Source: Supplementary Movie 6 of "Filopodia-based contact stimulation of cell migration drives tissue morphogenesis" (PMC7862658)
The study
The authors remove developing testes from Drosophila pupae, keep them in organ culture and film the nascent muscle cells (myotubes) on the testis surface, beneath an outer layer of pigment cells. They use RNAi, inhibitors and laser ablation to test what controls the behaviour of these cells.

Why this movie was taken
It tests the role of the Arp2/3 complex, an actin nucleator. The muscle driver mef2-Gal4 expresses an RNAi construct against the subunit arp3 (label "arp3 RNAi") together with two markers. The same testis is shown twice: left, LifeAct-EGFP (filamentous actin); right, mCD8-RFP (membrane marker, excluded from nuclei). Both are shown in greyscale. Testes are taken about 33 h after puparium formation and imaged by spinning disc microscopy, one z-stack every 5 min; the printed clock runs from 0 to 420 min. The scale bar has no printed value; it is 50 µm in the matching figure, so its length here is not certain.

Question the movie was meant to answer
How do the shape, protrusions, arrangement and movement of the myotubes look over time when arp3 is knocked down?

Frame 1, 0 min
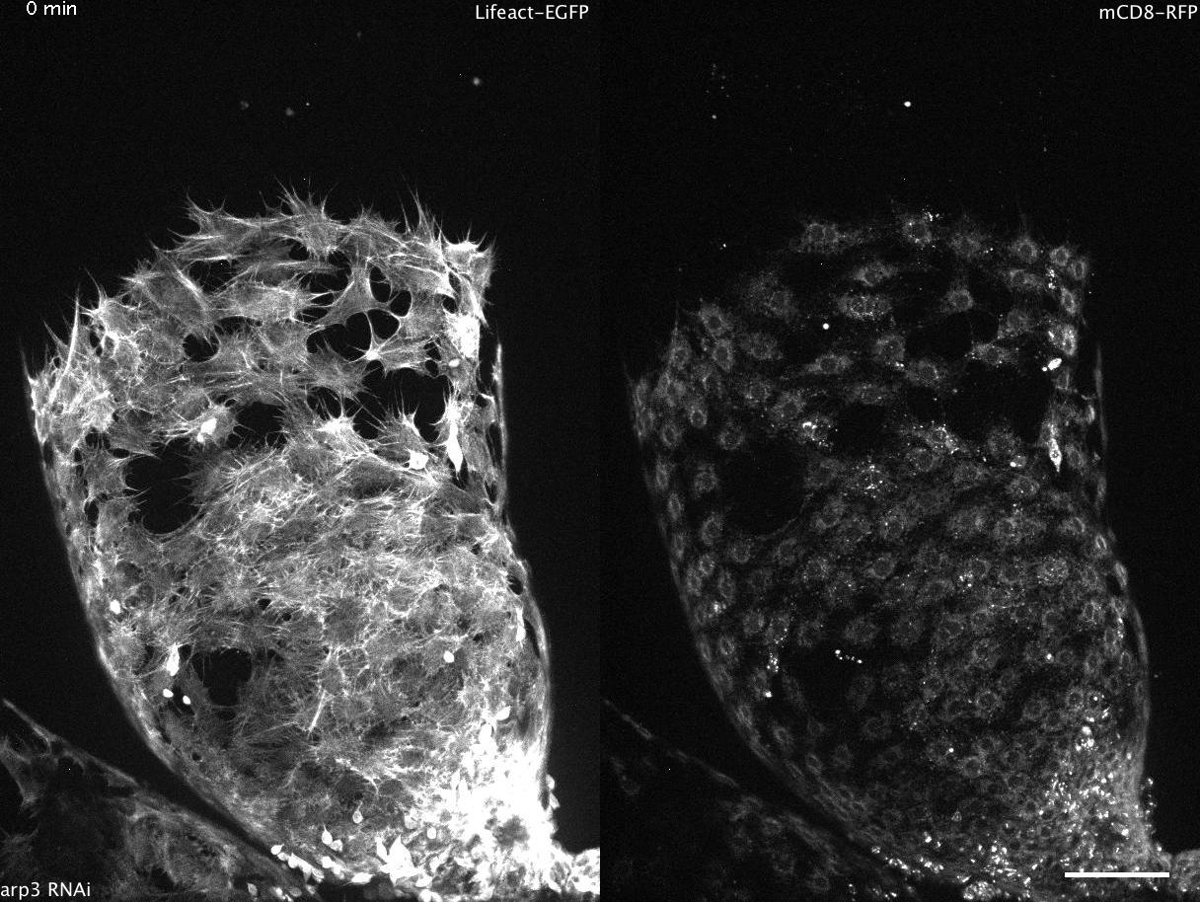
The nascent myotubes are spreading over the developing testis as a connected sheet, crawling between the germline-filled organ and its pigment-cell cover. In normal development they move onto the testis from the genital disc side, at its base, and advance toward the tip, later forming the muscle sheath that helps shape the adult testis (PMC5769643). Such a sheet must push outward into free space while its cells keep contact with one another. Arp2/3 nucleates branched actin, in many cells the engine of broad lamellipodia, whereas formins and similar factors build unbranched bundles. Untreated myotubes in this study already move with filopodia-like spikes and show no broad lamellipodia. Knocking down arp3 in the muscle lineage therefore tests what branched actin adds to a spike-based crawl: spike shape, cell contacts or speed.

The myotubes have already covered much of the visible surface, densely toward the base and loosely near the front. LifeAct shows tapering actin spikes at the leading edge and around the gaps, with long bundles running through the cell bodies, so the normal type of protrusion persists under this knockdown. Front cells are stretched and star-shaped, joined by thin bridges around rounded holes; mCD8-RFP outlines their dark nuclei, well spaced here and packed toward the base. The holes suggest imperfect cohesion, but untreated sheets have holes too, and one frame cannot tell whether they are opening or closing, nor can it show movement.

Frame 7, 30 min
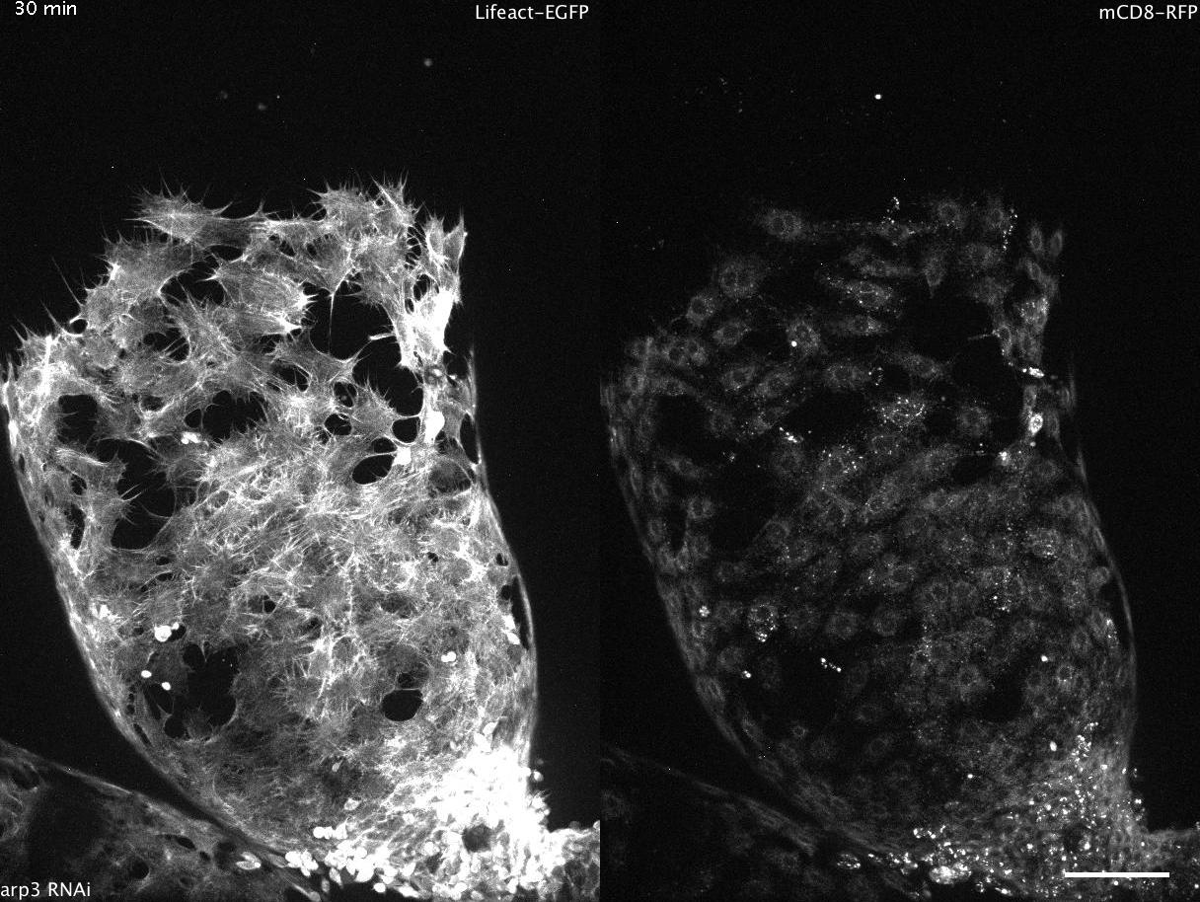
The myotubes keep exchanging partners: contacts break in some places and form in others, so the sheet's gaps are being actively remodelled. Behind the front, a star-shaped cell loses its lower bridges and draws back toward its neighbours, leaving a long, thin tether that tapers into the gap. The small holes around it fuse into one large opening. Nearby, another cell extends bridges to the lateral strand of cells and splits a wide gap into smaller ones.

The denser sheet is not immune: a round hole opens near the base at about 15 to 20 min and persists, and others widen along the side, so the holes' share of the covered area rises slightly. Actomyosin tension pulling on sparse contacts probably rounds these holes, although cells crawling apart could also open them. LifeAct spikes still fringe the free edges, with no broad lamellipodia evident. The front advances little once drift of the whole organ is discounted, so movement here is mostly local rearrangement. Untreated testes of this study also open and reshape rounded holes, so the tearing by itself does not reveal Arp3 loss.

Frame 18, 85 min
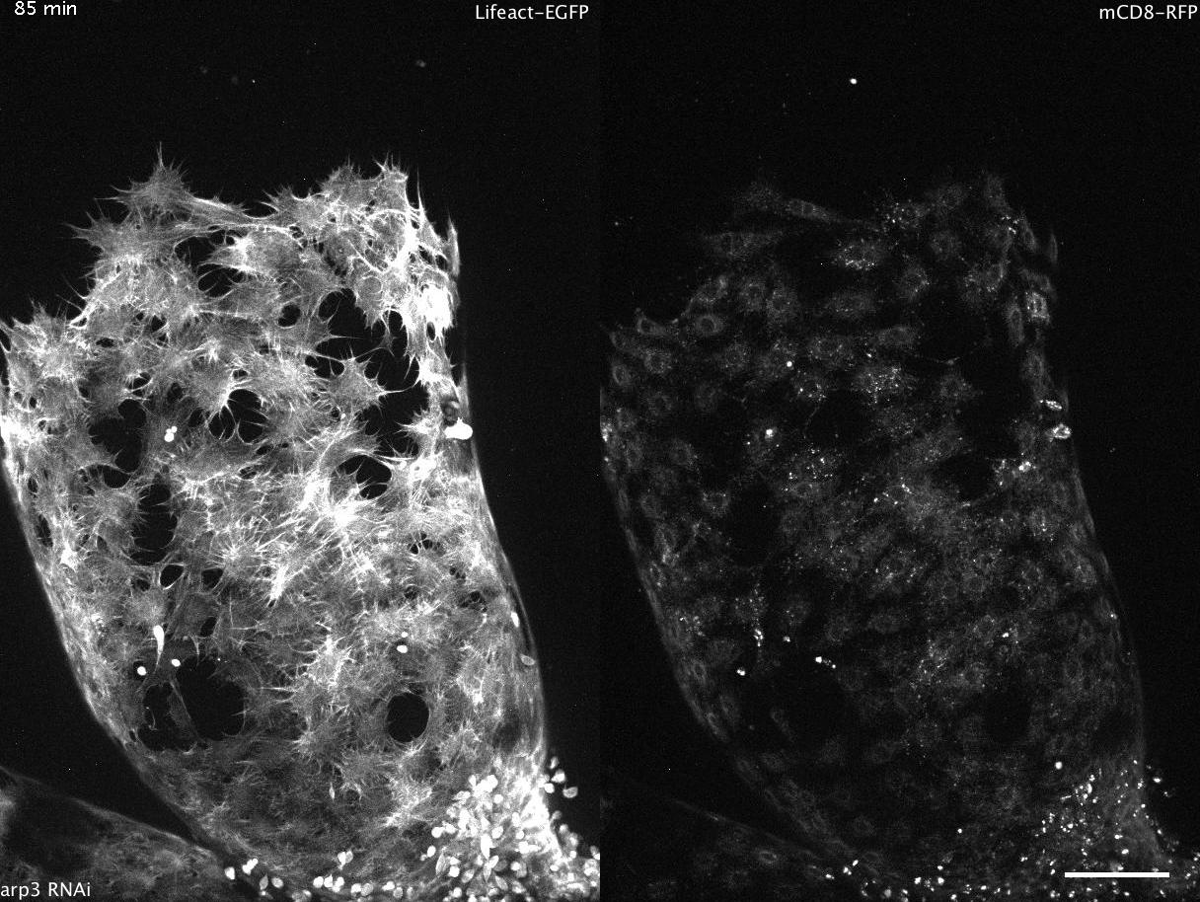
The myotubes continue to trade neighbours, opening and closing gaps with no net gain in cohesion. Beside the lateral strand, cells reach into the large opening and by 50 min span it with a long, curved bridge. The bridge thins to a taut arc, then is lost as a span by 85 min, leaving star-shaped cells whose LifeAct spikes point into the space. On the opposite flank, cells spread into the big gap and break it into smaller holes, so this knockdown does not abolish closure. The round hole near the base, however, keeps its smooth outline and nearly doubles in area over this interval.

The smooth, concave arcs around many holes fit contractile actin cables pulled between a few anchor points, though myosin is not labelled; pull from such arcs, or from the cells behind them, would explain a hole that widens and stays round. In the denser sheet, LifeAct bundles brighten and converge into star-like arrays, probably unbranched actin under tension. The front moves outward only slightly and unevenly, with spiky cells leading and no broad lamellipodia evident. Motility therefore persists, but so far it mostly reshuffles cells. Smooth arcs and persisting round holes also occur in untreated sheets, so they are not in themselves signs of Arp3 loss.

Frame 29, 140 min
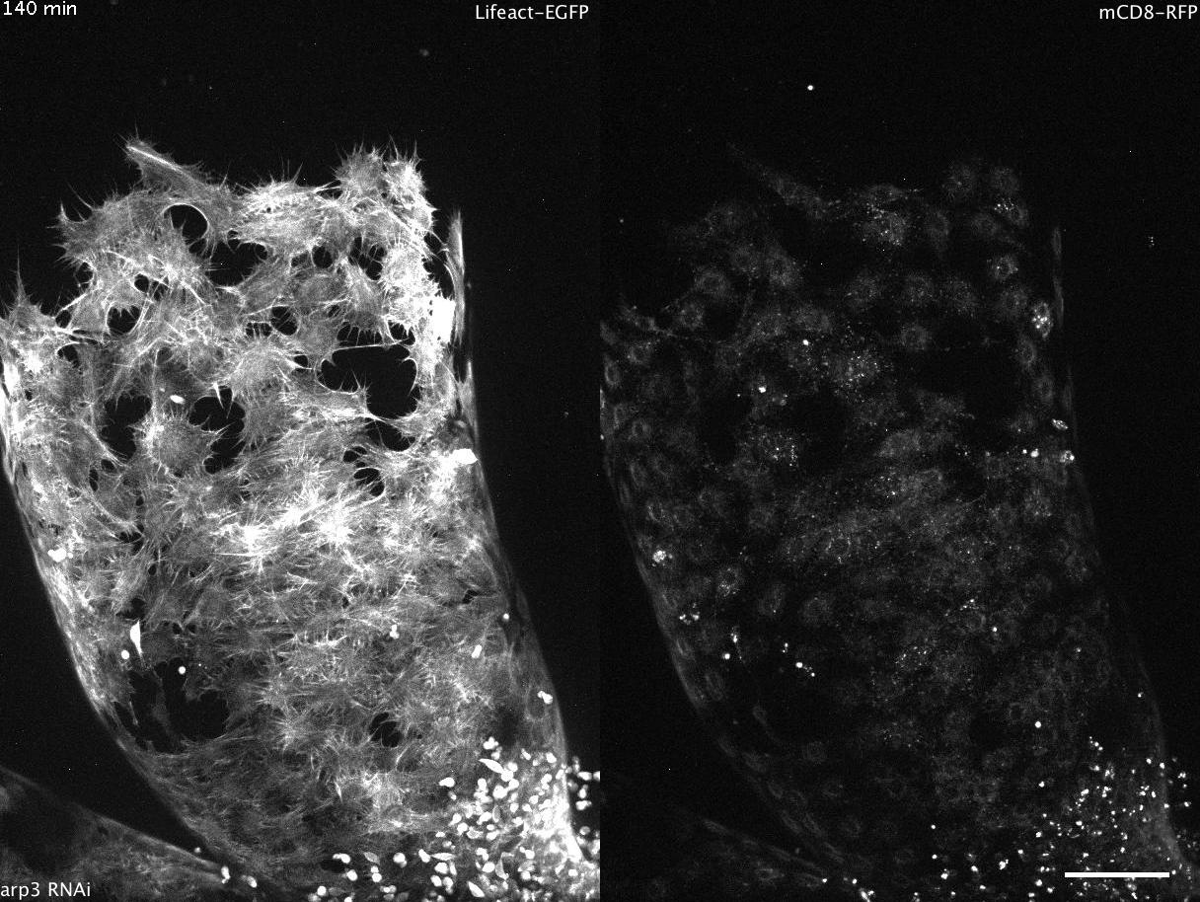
The myotubes now close more gaps than they open, especially in the denser sheet. The round hole near the base, at its widest until about 95 min, is invaded by spiky edges that reach in as fingers, and it shrinks to about a third of its area by 140 min, losing its smooth outline. Several flank holes fill in too.

Beside the lateral strand, the star-shaped cell elongates and reaches the strand by about 110 min, while a thin tether forms above it. Both links last to 140 min, leaving a smaller, rounded opening between them. Adhesion of spike tips followed by spreading of the cell body probably produces this slow closure; in another testis of this study, a focal adhesion marker does dot such spikes. Little branched actin may be needed, although residual Arp3 could contribute.

Nearer the front, cohesion remains poor: holes persist or reshape, and a smooth actin arc comes to border a rounded gap behind a leading cell that stretches outward. Advance is still modest and uneven, and LifeAct spikes dominate the free edges.

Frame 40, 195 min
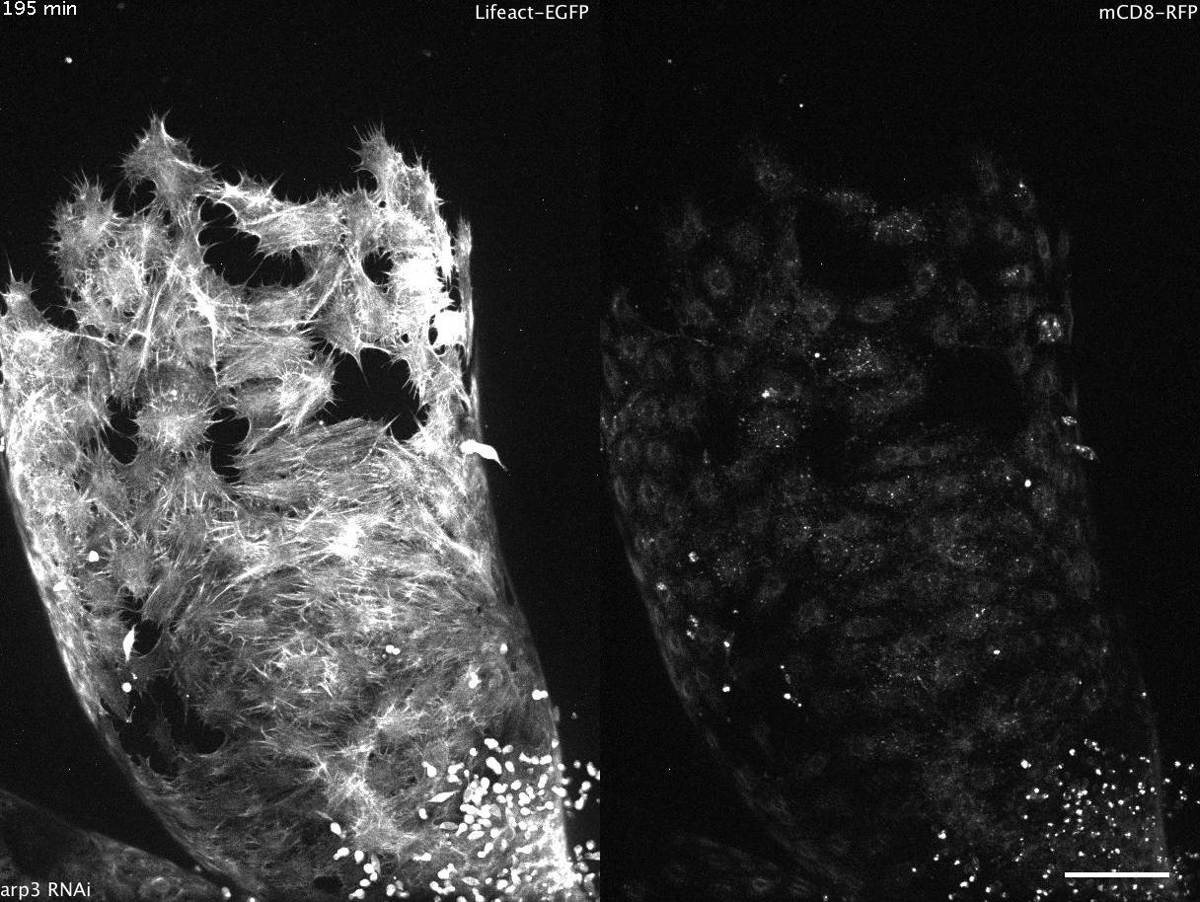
The myotubes consolidate the rear sheet while the front stays perforated. The basal hole and the small holes below the lateral link seal by about 170 min, and that link merges into the sheet edge. The thin tether above it does not break: spiky cells behind it fill the narrow space between tether and sheet, and by about 180 to 185 min it has become the smooth edge of the advancing sheet. The tether thus served as a scaffold for closure on that side, probably because cells can adhere to it and spread along it. The opening below it still becomes larger and rounder, because the lower link has drawn back into the sheet edge. At the front, the strands between two gaps thin and part between about 160 and 185 min, and the gaps fuse as the leading cell pulls forward and becomes star-shaped.

Behind the lateral opening, star-like LifeAct arrays give way to longer, more parallel bundles running across the testis. Tension shared between well-connected cells probably aligns this actin, perhaps an early step toward the circumferential muscle of the adult sheath. Where contacts are few, the same pulling probably breaks links. Front advance remains modest and spike-edged.

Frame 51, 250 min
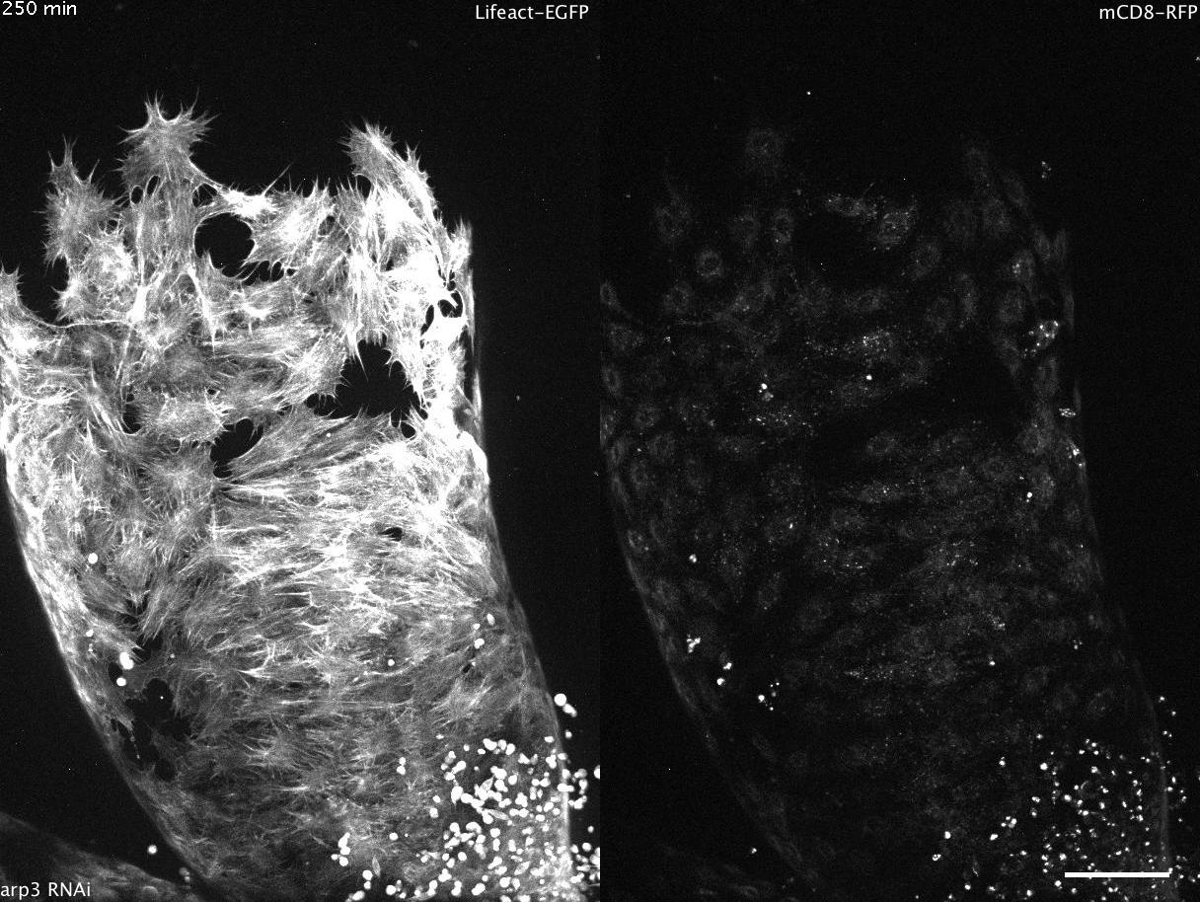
The myotubes extend the ordered, transverse actin pattern toward the base. The star-like LifeAct arrays still present there at 195 min give way to roughly parallel bundles across the testis by 250 min, the strongest gain in alignment so far. This fits my guess that shared tension aligns actin once contacts are dense, although cell elongation could do the same. Untreated sheets in this study also gain transverse bundles over a similar time, so this is probably normal maturation that continues with less Arp3.

Nearer the front, cohesion improves in places. Spiky edges from both sides close the gap beside the lateral strand by about 220 min, and the flank hole narrows to a slit. The large front gap shrinks to roughly half its size and rounds up, so the earlier fusion of gaps there was partly reversed. The lateral opening and the hole next to it change shape but stay open, which shows how slow closure is here.

A front cell holds out one straight actin protrusion from about 200 min; it is longest at about 235 to 240 min and has nearly gone by 250 min. It lasts far too long for a brief exploratory spike, yet it wins no contact with the neighbour. Leading cells stretch into separate, spike-tipped projections and gain only modest ground.

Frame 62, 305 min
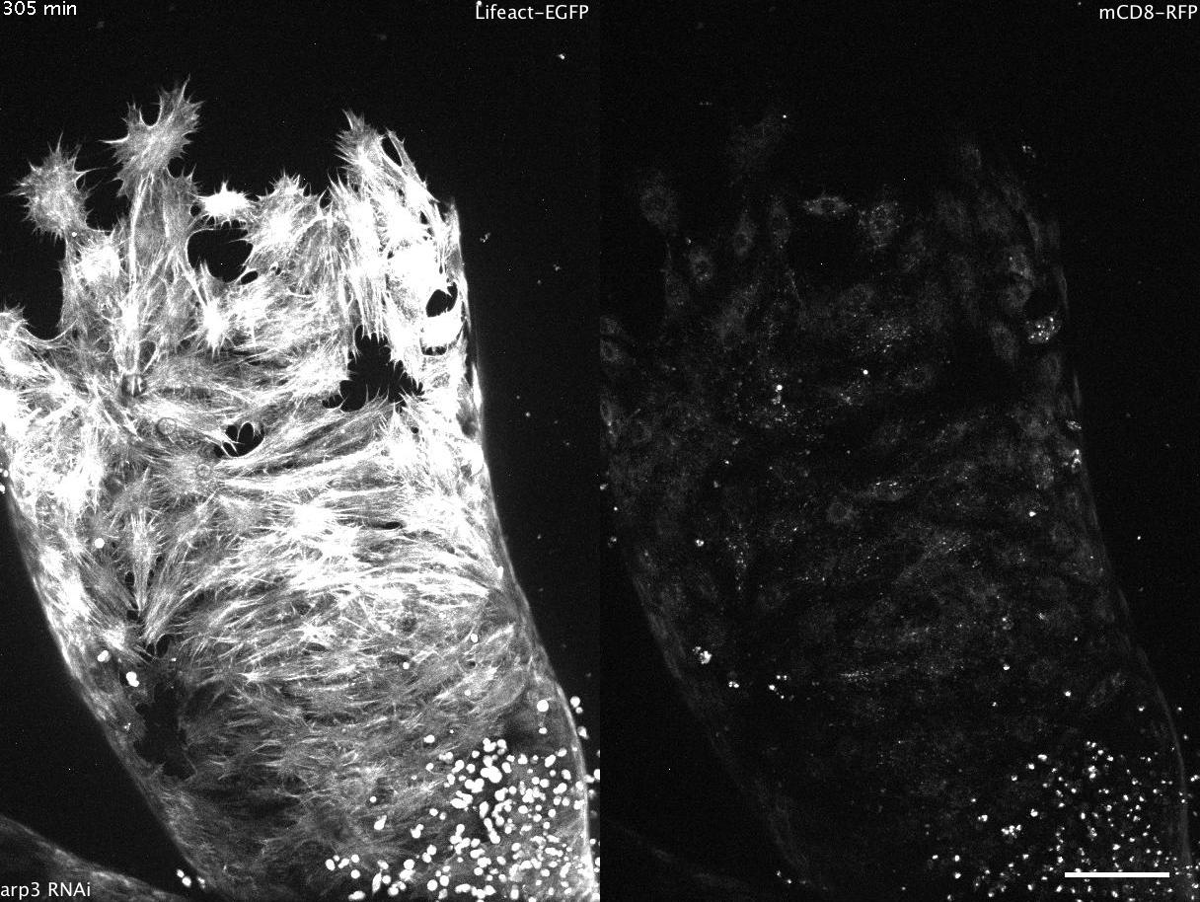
The myotubes strengthen the transverse actin array in the rear while their connections at the front thin out. Behind the lateral opening, LifeAct bundles become longer and more nearly parallel across the testis, and many converge on a focus at the opposite flank, as expected if tension passes through connected cells. mCD8-RFP is too weak here to show whether the cells themselves elongate.

Two leading cells pull ahead into star-shaped, spiky heads on narrowing necks. A third cell, beside the front hole, loses its thin link to the neighbouring column between about 270 and 280 min and rounds into a compact, bright star. Probably spike tips grip and pull while too few lateral contacts hold the cells together, so the front splits into separate projections.

Closure continues further back: a finger-like process enters the central gap from about 280 min, leaving a much smaller hole by 305 min. The lateral opening shrinks only slightly, while small holes in the lateral strand merge into one rounded gap, so repair remains local and incomplete.

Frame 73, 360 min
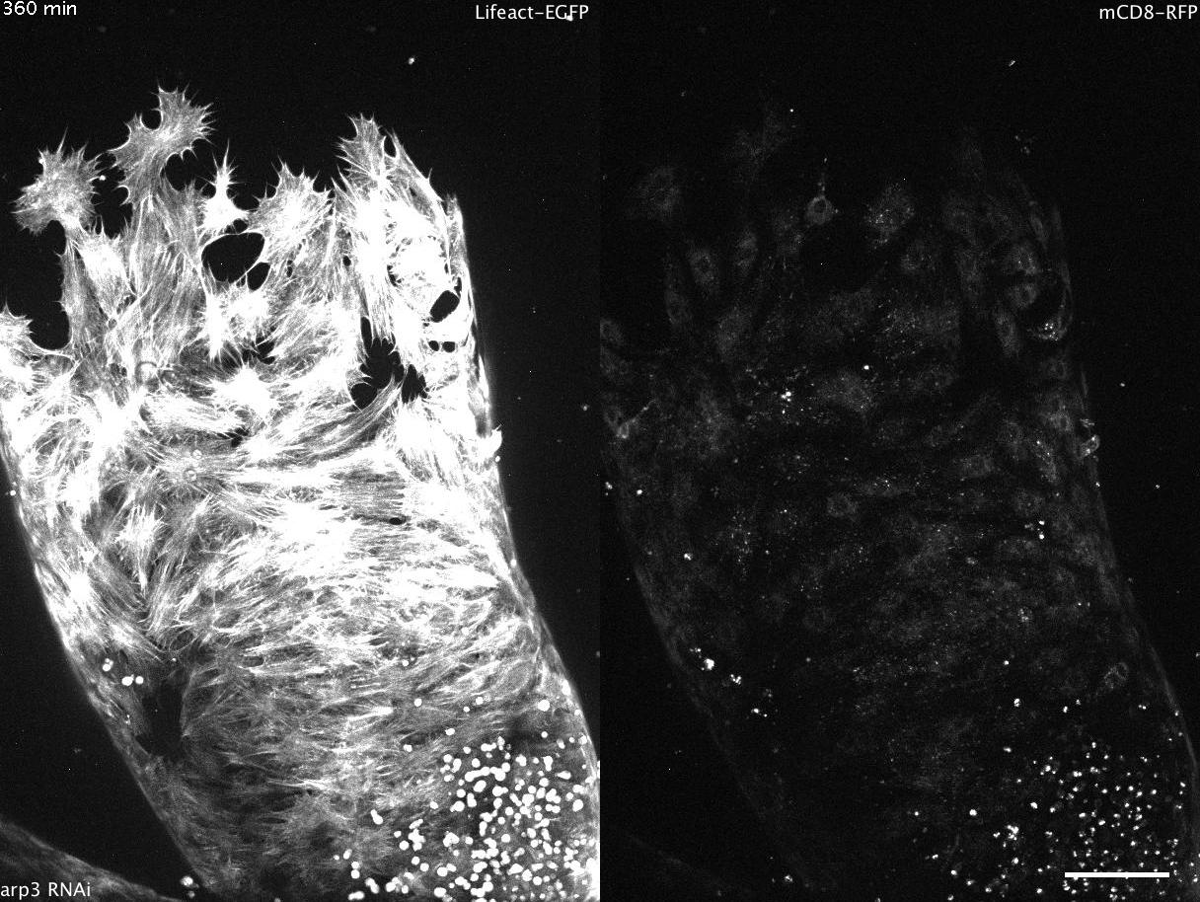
The myotubes nearly close the central gap while the front stalls. Spiky edges and the finger-like process reduce that gap to a small slit by about 330 min, and only a trace remains at 360 min. Cells beside the lateral opening reach thin processes into its lower corner by about 325 min, and by about 350 min these have divided it into lobes. Cohesion is still not secure: a small opening next to the front hole widens through this interval, separated from it only by a thin arc, and irregular openings appear further behind from about 325 to 330 min. A row of small gaps below the rounded gap in the lateral strand also stays open.

The compact star cell stretches outward behind a narrow, forward spike that mCD8-RFP also outlines, so the membrane extends with the actin. Thin, smooth arcs still tether it around the front hole, suggesting tension holds it back. The two leading heads reshape but gain almost no ground.

The rear transverse array persists, with LifeAct brighter, though saturation and reporter build-up prevent reading this as more actin. Spike-based spreading closes small gaps at this stage without moving the sheet forward.

